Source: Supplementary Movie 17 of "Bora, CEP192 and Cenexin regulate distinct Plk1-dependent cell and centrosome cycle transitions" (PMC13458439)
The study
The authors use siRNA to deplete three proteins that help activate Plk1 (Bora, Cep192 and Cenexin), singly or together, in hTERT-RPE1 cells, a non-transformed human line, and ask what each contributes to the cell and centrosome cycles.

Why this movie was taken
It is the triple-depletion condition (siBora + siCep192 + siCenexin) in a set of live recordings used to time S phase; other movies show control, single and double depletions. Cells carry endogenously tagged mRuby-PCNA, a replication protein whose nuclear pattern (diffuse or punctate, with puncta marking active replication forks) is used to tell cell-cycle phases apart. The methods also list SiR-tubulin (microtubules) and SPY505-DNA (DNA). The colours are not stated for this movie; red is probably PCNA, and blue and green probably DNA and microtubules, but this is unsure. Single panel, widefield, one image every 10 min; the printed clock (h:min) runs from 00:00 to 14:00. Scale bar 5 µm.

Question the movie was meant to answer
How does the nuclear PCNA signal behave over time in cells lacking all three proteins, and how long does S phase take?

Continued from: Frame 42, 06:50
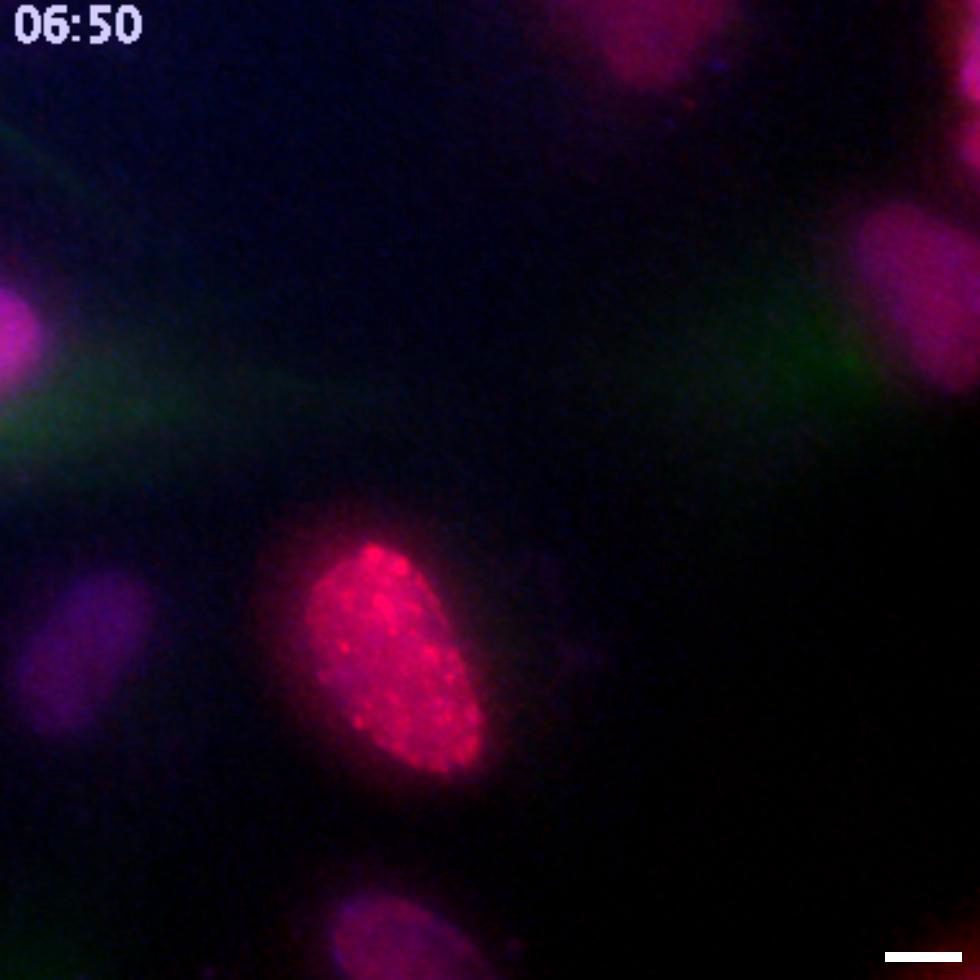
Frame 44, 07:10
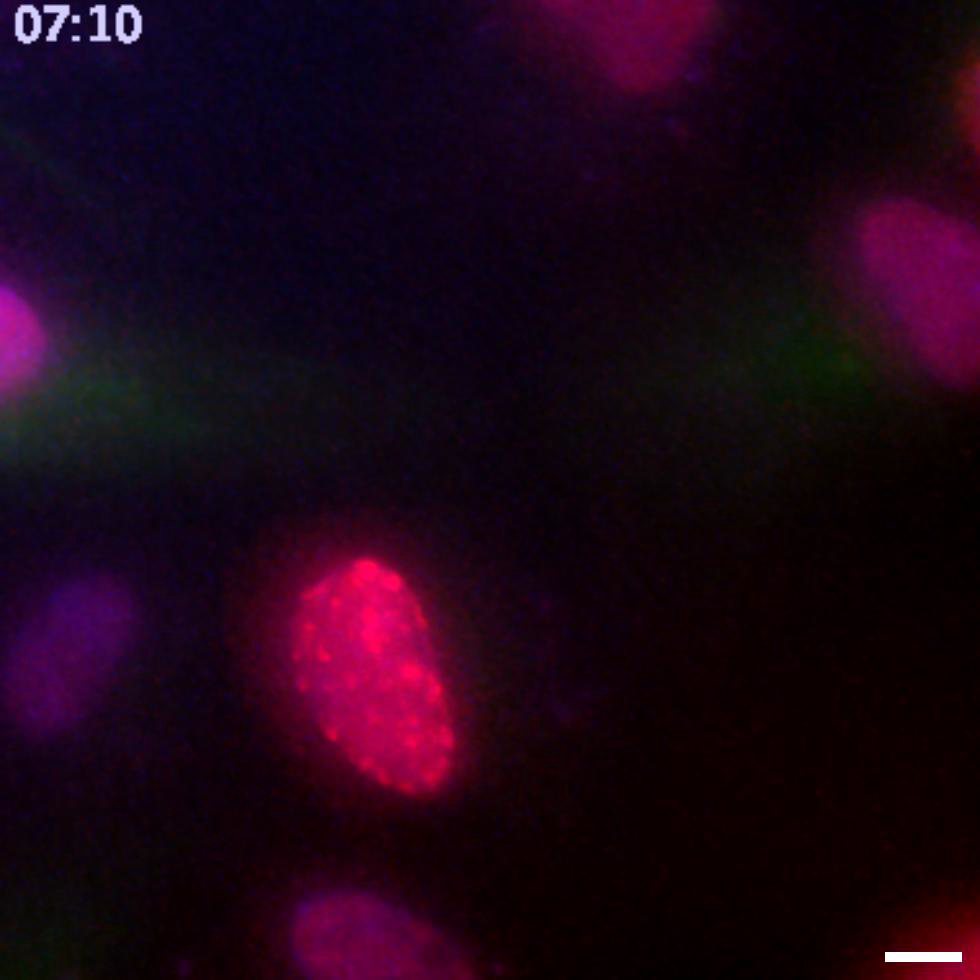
The brightest nucleus is still in mid-to-late S, and replication now looks increasingly confined to particular domains. PCNA foci form a clearer beaded rim along both long edges and around one pole, while the interior between the larger clusters looks smoother. The same landmarks, a pair at the opposite pole, an elongated interior cluster and a patch near one edge, can be followed across all 20 minutes. In other mammalian cells, individual replication foci last tens of minutes as polymerases copy a chromatin domain, so this persistence fits genuine replication sites rather than noise. A small focus change could still exaggerate the rim. PCNA has been punctate for about 320 minutes, or just over seven hours counting the initial mottling, within the normal range and with no end yet.

The nucleus shifts about 2 µm and turns slightly. Neighbours move by different amounts, consistent with continued crawling. The adjacent low-PCNA nucleus stays smooth, and the division at the field edge can no longer be assessed.

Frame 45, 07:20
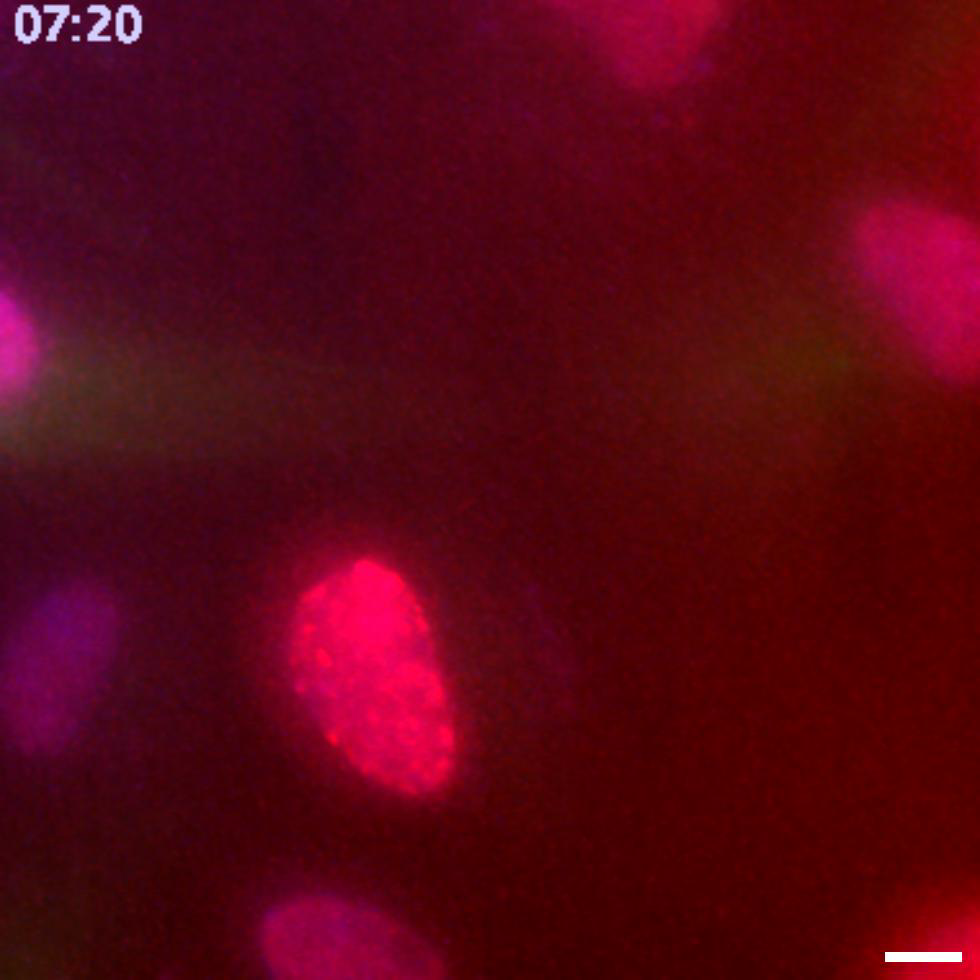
The brightest nucleus is still in mid-to-late S. Its PCNA foci remain visible along both edges, at the lower pole and in the small patch near one edge, at the same sites as ten minutes earlier, so the same chromatin domains are probably still being copied. The interior cluster and the upper pole now look smoothly bright, but this should not be read as foci merging into very late S patches. Signal in the PCNA channel has again risen across the whole field, including cell-free space, a milder repeat of the 06:40 flare that reduces contrast. For the same reason, the apparent PCNA gain in neighbouring nuclei is not evidence of accumulation, and they still show no foci. PCNA has been punctate for about 330 minutes, or seven hours and twenty minutes counting the initial mottling, with no end yet.

This nucleus barely moves, while the one below it shifts about 2 µm, consistent with independent crawling. No visible nucleus enters mitosis.

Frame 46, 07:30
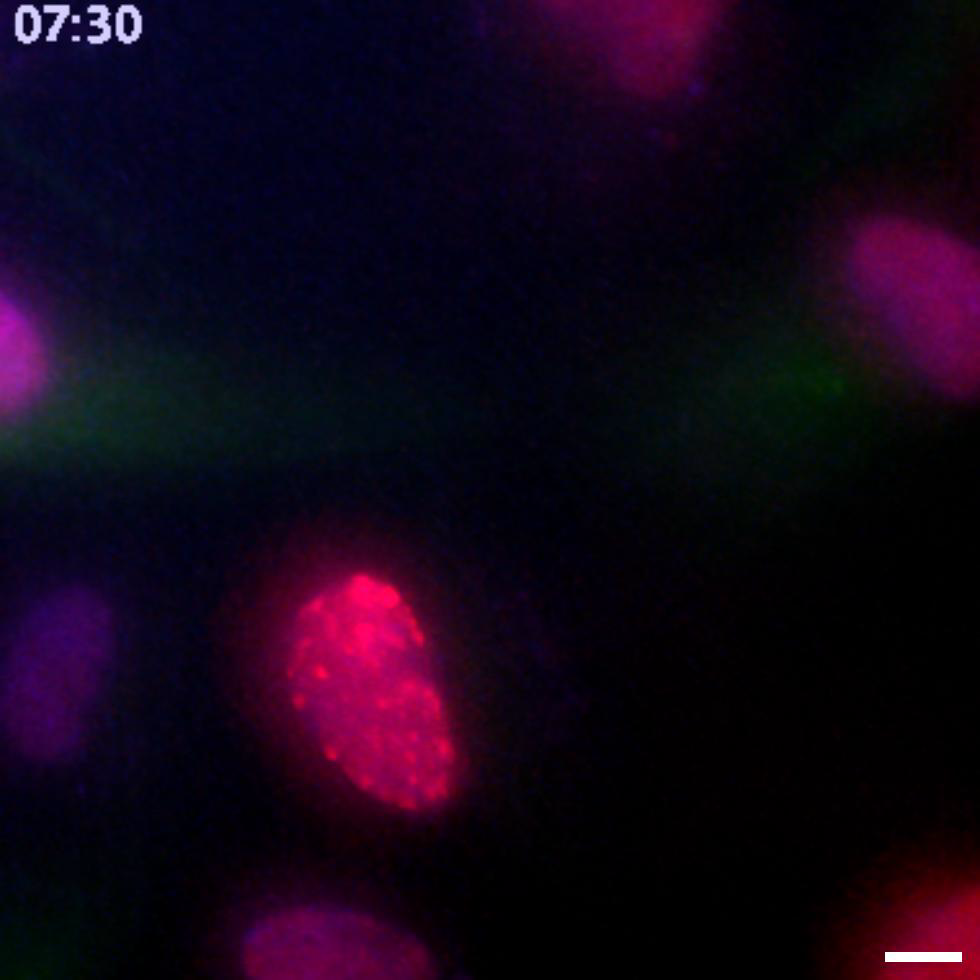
The brightest nucleus is still replicating, and its forks now look more tightly grouped, as expected on approach to late S phase. With the field-wide signal back to its usual level, the smooth brightness seen at 07:20 resolves again into separate PCNA foci. This confirms that the domains had not merged. Two coarse foci, each about 1 µm across, cap one pole beside the interior cluster. Well-spaced specks line one edge, and finer ones persist toward the other pole. Much of the remaining interior is smooth, probably chromatin already copied or holding only unbound PCNA, although sharper focus may add to the contrast. PCNA has been punctate for about 340 minutes, or seven and a half hours counting the initial mottling, still within the normal range and with no end yet.

Neighbouring nuclei remain smooth, so their apparent PCNA gain was indeed spurious. Most nuclei shift together by up to about 1 µm, probably stage drift rather than crawling. No visible cell enters mitosis.

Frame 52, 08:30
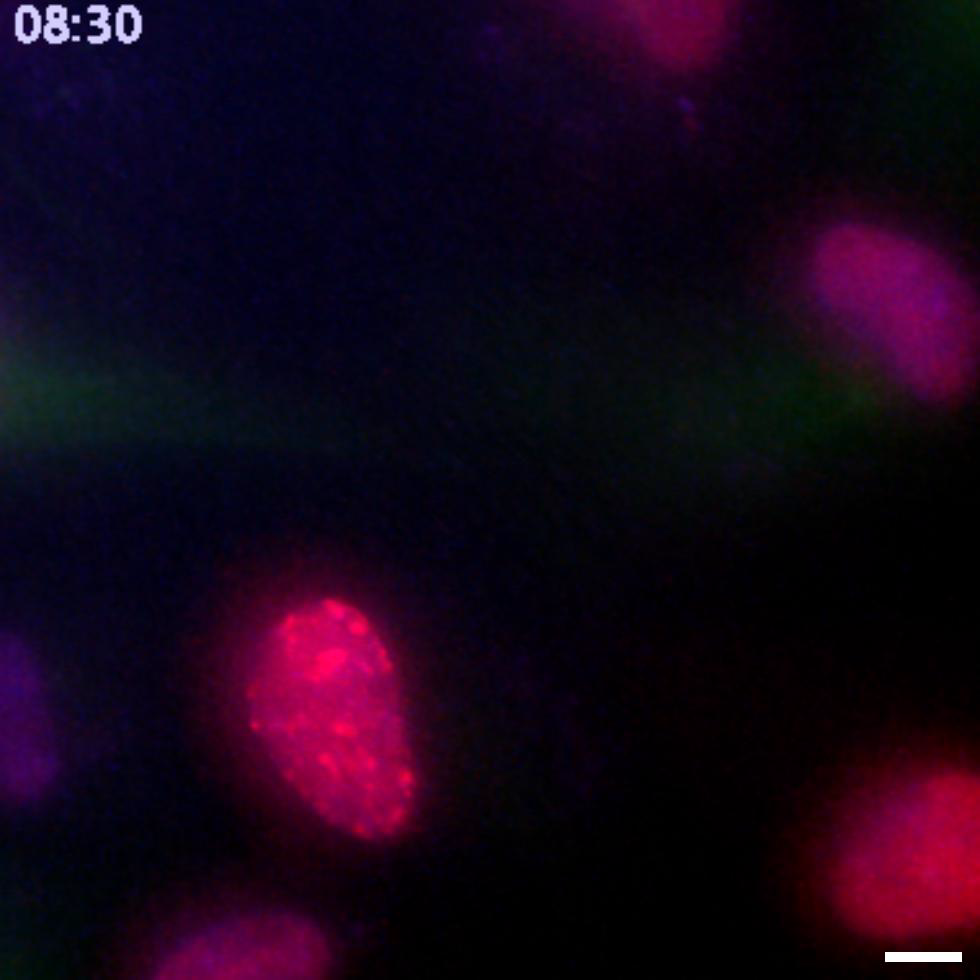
The brightest nucleus appears to be moving into late S phase. From about 08:00 the loose interior PCNA cluster gathers into a compact patch roughly 2 µm across, which persists to 08:30. Forks are probably clustering in late-replicating heterochromatin there. The many smaller foci along the rim, at both poles and in the interior stay about as numerous as before, so replication continues widely and this is not yet the end of S phase; slight softening of focus at 08:30 lowers their contrast. A sharp speck in the probable microtubule channel appears only at 08:20, so it should not be read as a centrosome.

PCNA has been punctate for about 400 minutes, or eight and a half hours counting the initial mottling. With onset unseen, that longer estimate is a minimum and nears the upper end of the normal range, so modest prolongation is now possible but not shown.

A PCNA-rich nucleus moves further into view without clear foci, perhaps in G2, or in S with its foci blurred. No visible cell enters mitosis.

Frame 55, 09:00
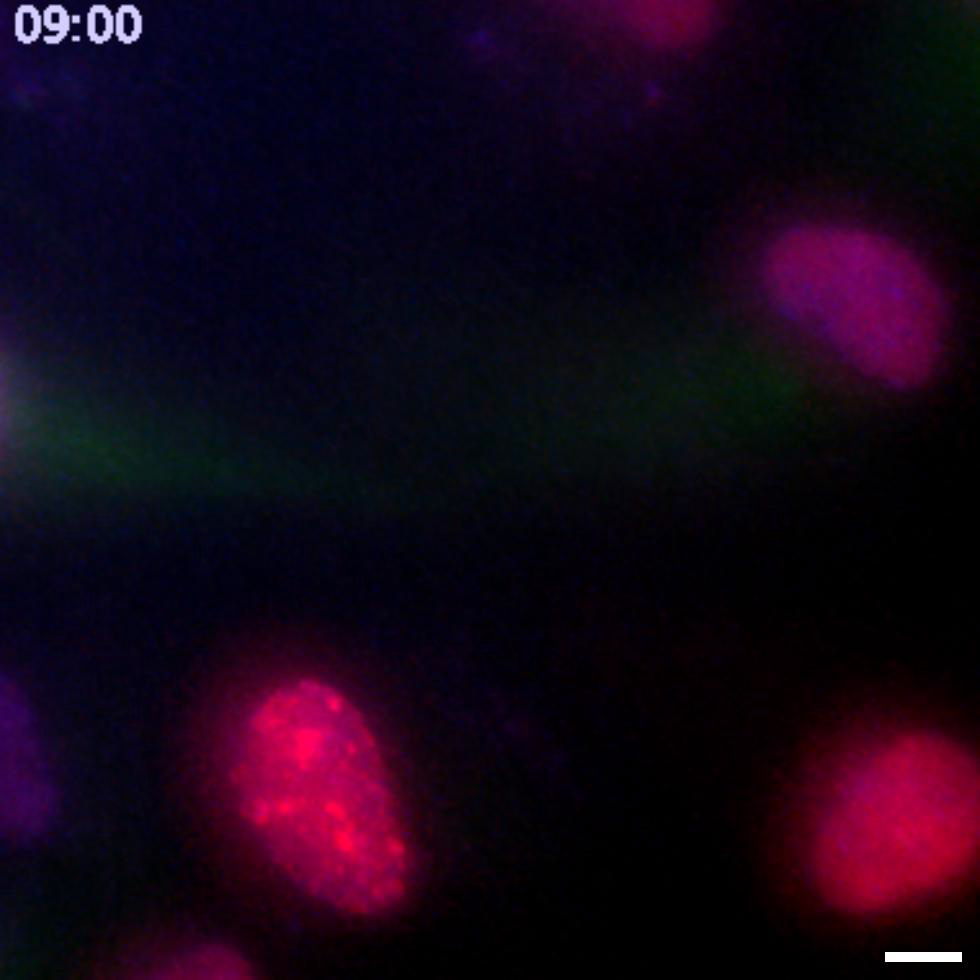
The brightest nucleus moves further into late S phase, with replication concentrating in a few large interior domains. The compact PCNA patch near one pole persists throughout, and from 08:50 a second set of coarse foci, each about 1 µm across, forms a row in the opposite half. The rim becomes less regularly beaded, though a slight change in focal plane could contribute. These interior sites are probably clustered forks copying late-replicating heterochromatin, perhaps around nucleoli. Many small specks remain, so S phase is not ending yet. PCNA has been punctate for about 430 minutes, or nine hours counting the initial mottling. If that mottling was replication, S phase is at the upper end of normal and may be modestly prolonged.

The PCNA-rich neighbour, now almost fully in view, stays smooth. That favours G2 slightly, but its blurred edge suggests it is out of focus, so S phase remains possible. Nuclei travel about 2–5 µm in different directions, consistent with crawling, and no visible nucleus condenses its chromosomes.

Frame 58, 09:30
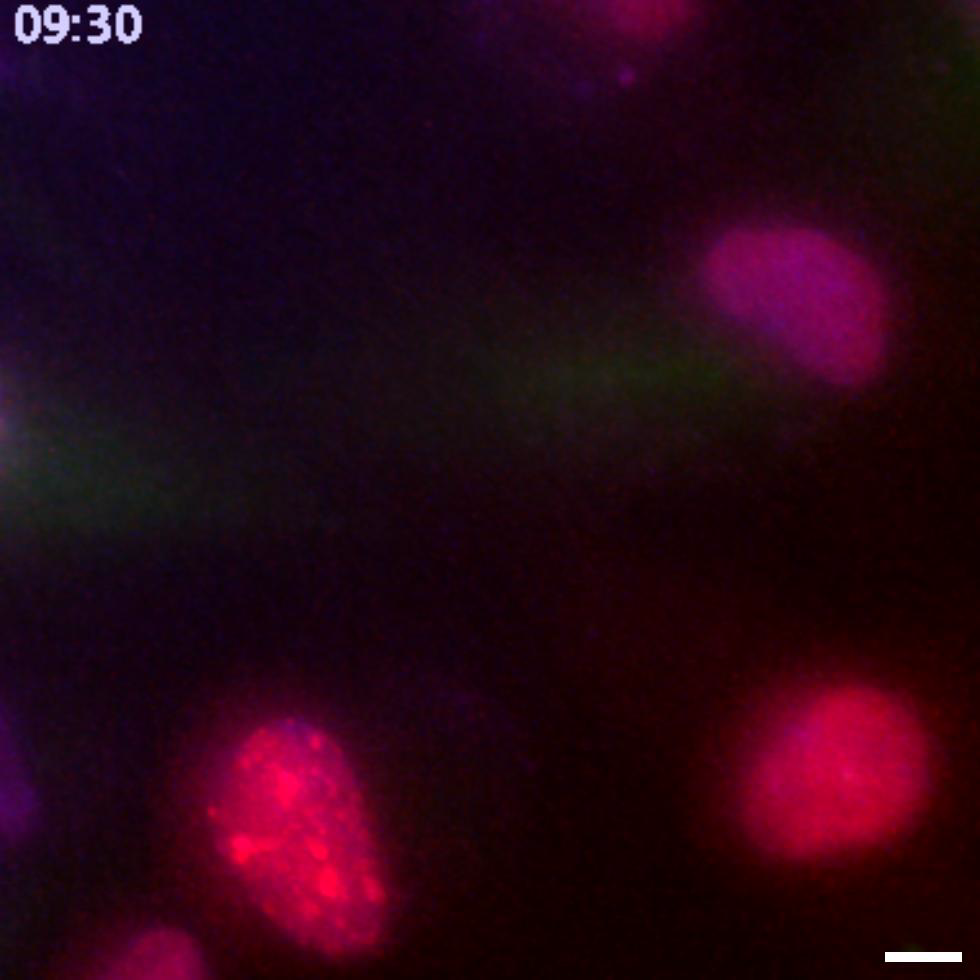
The brightest nucleus advances further into late S phase, with its remaining forks gathering into fewer, larger domains. By 09:20 the row of PCNA foci in one half has coarsened into two dominant clusters, one at the nuclear edge and one deeper inside. Both persist at 09:30 alongside the compact interior patch. These probably mark late-replicating heterochromatin. Small specks remain, so replication is not finished; a mild field-wide rise in the PCNA channel at 09:30 means its overall brightness should not be compared. PCNA has been punctate for about 460 minutes, or nine and a half hours counting the initial mottling, so modest prolongation is plausible but still depends on that early reading.

The PCNA-rich neighbour, now wholly in view, stays smooth in every frame, strengthening G2 somewhat, although defocus could still hide foci. It travels about 5 µm, while the low-PCNA nucleus moves nearly 4 µm toward adjacent microtubule signal, consistent with crawling plus some shared drift. Neither nucleus shows chromosome condensation.

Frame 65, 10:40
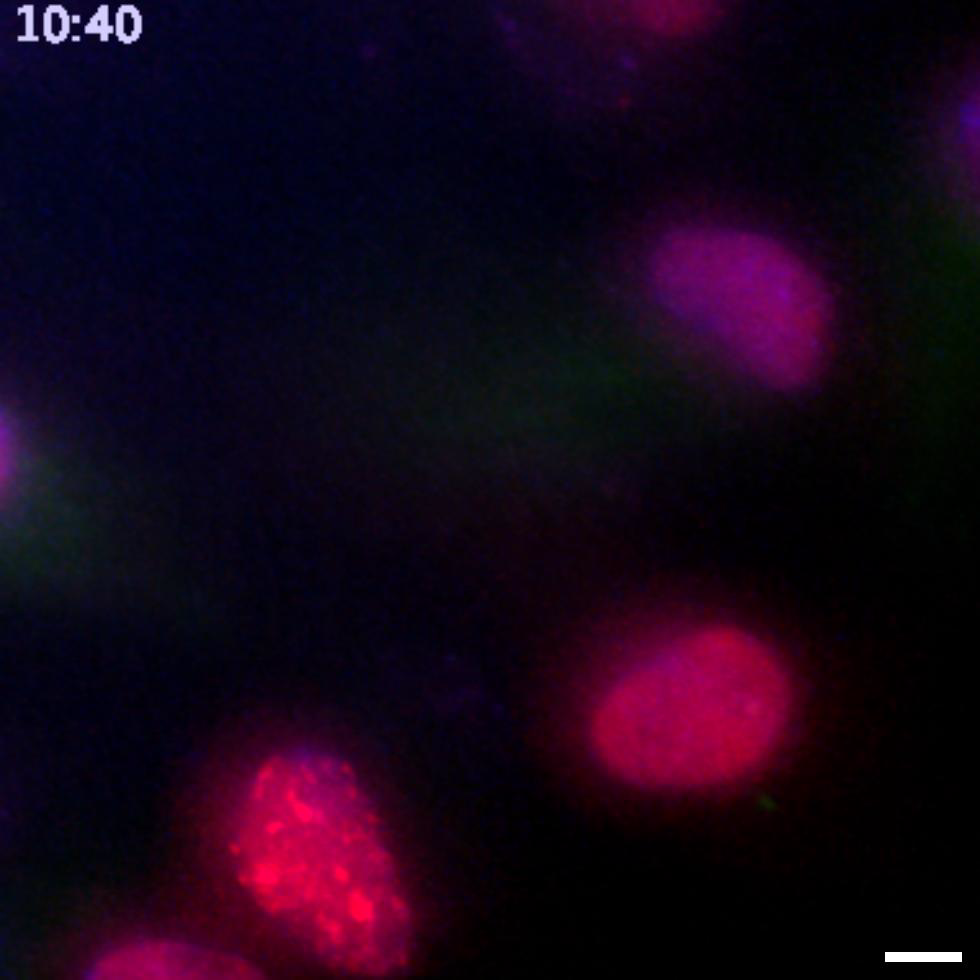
The brightest nucleus is still in late S phase. Its coarse PCNA foci persist through 10:40, including clusters near one edge and in the half opposite the compact patch, so forks in probable late-replicating heterochromatin are still working. The compact patch itself shrinks to a narrower streak with separate foci, perhaps because part of that domain has finished, although focus could contribute. Many small foci remain. PCNA has been punctate for about 530 minutes, or 10 h 40 min counting the initial mottling; if that was replication, modest prolongation becomes more likely.

The PCNA-rich neighbour is probably not replicating. Its outline sharpens while its signal stays free of clear foci, which weakens defocus as an explanation and favours G2, though G1 is not excluded. It travels about 10 µm, well beyond shared drift, so its cell is crawling. A speck in the probable microtubule channel follows it from 09:40, perhaps a centrosome or midbody remnant. No visible nucleus enters mitosis.

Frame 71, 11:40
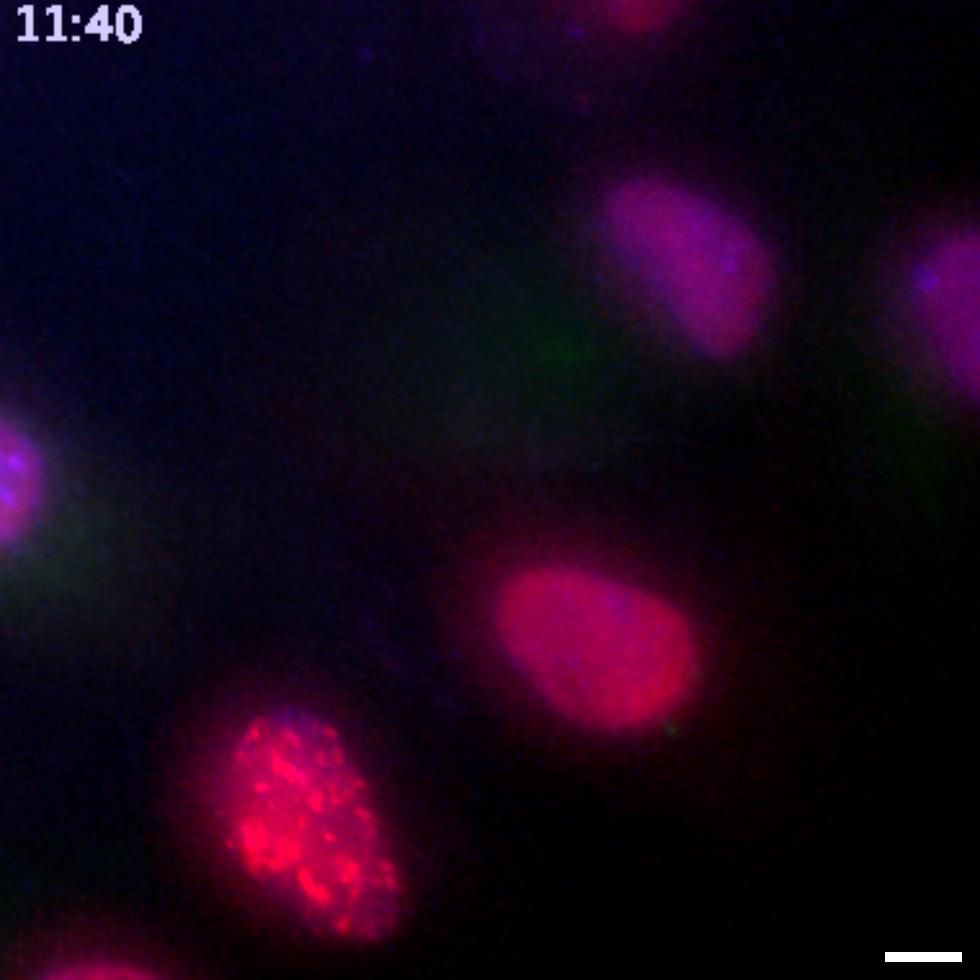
The brightest nucleus is still in late S phase. Its PCNA foci are no fewer and stand out more strongly by 11:40: coarse clusters persist near one edge and in the opposite half, and the compact patch still looks like a narrow streak. Forks in probable late-replicating heterochromatin therefore remain active, with many small foci alongside. PCNA has been resolvably punctate for about 590 minutes, just beyond the 6–9 hours expected, so modest prolongation no longer depends on reading the initial mottling as replication. One cell without a matched control here cannot attribute this to depletion; imaging stress or replication damage could also slow it.

The PCNA-rich neighbour stays smooth, still favouring G2 without excluding G1. It travels about 7 µm as its long axis swings round, against roughly 3 µm for the replicating nucleus, so crawling adds to any drift. The probable microtubule speck stays at its trailing side and does not turn with it, suggesting a persistent cytoplasmic structure, perhaps a centrosome or midbody remnant. No visible nucleus enters mitosis.

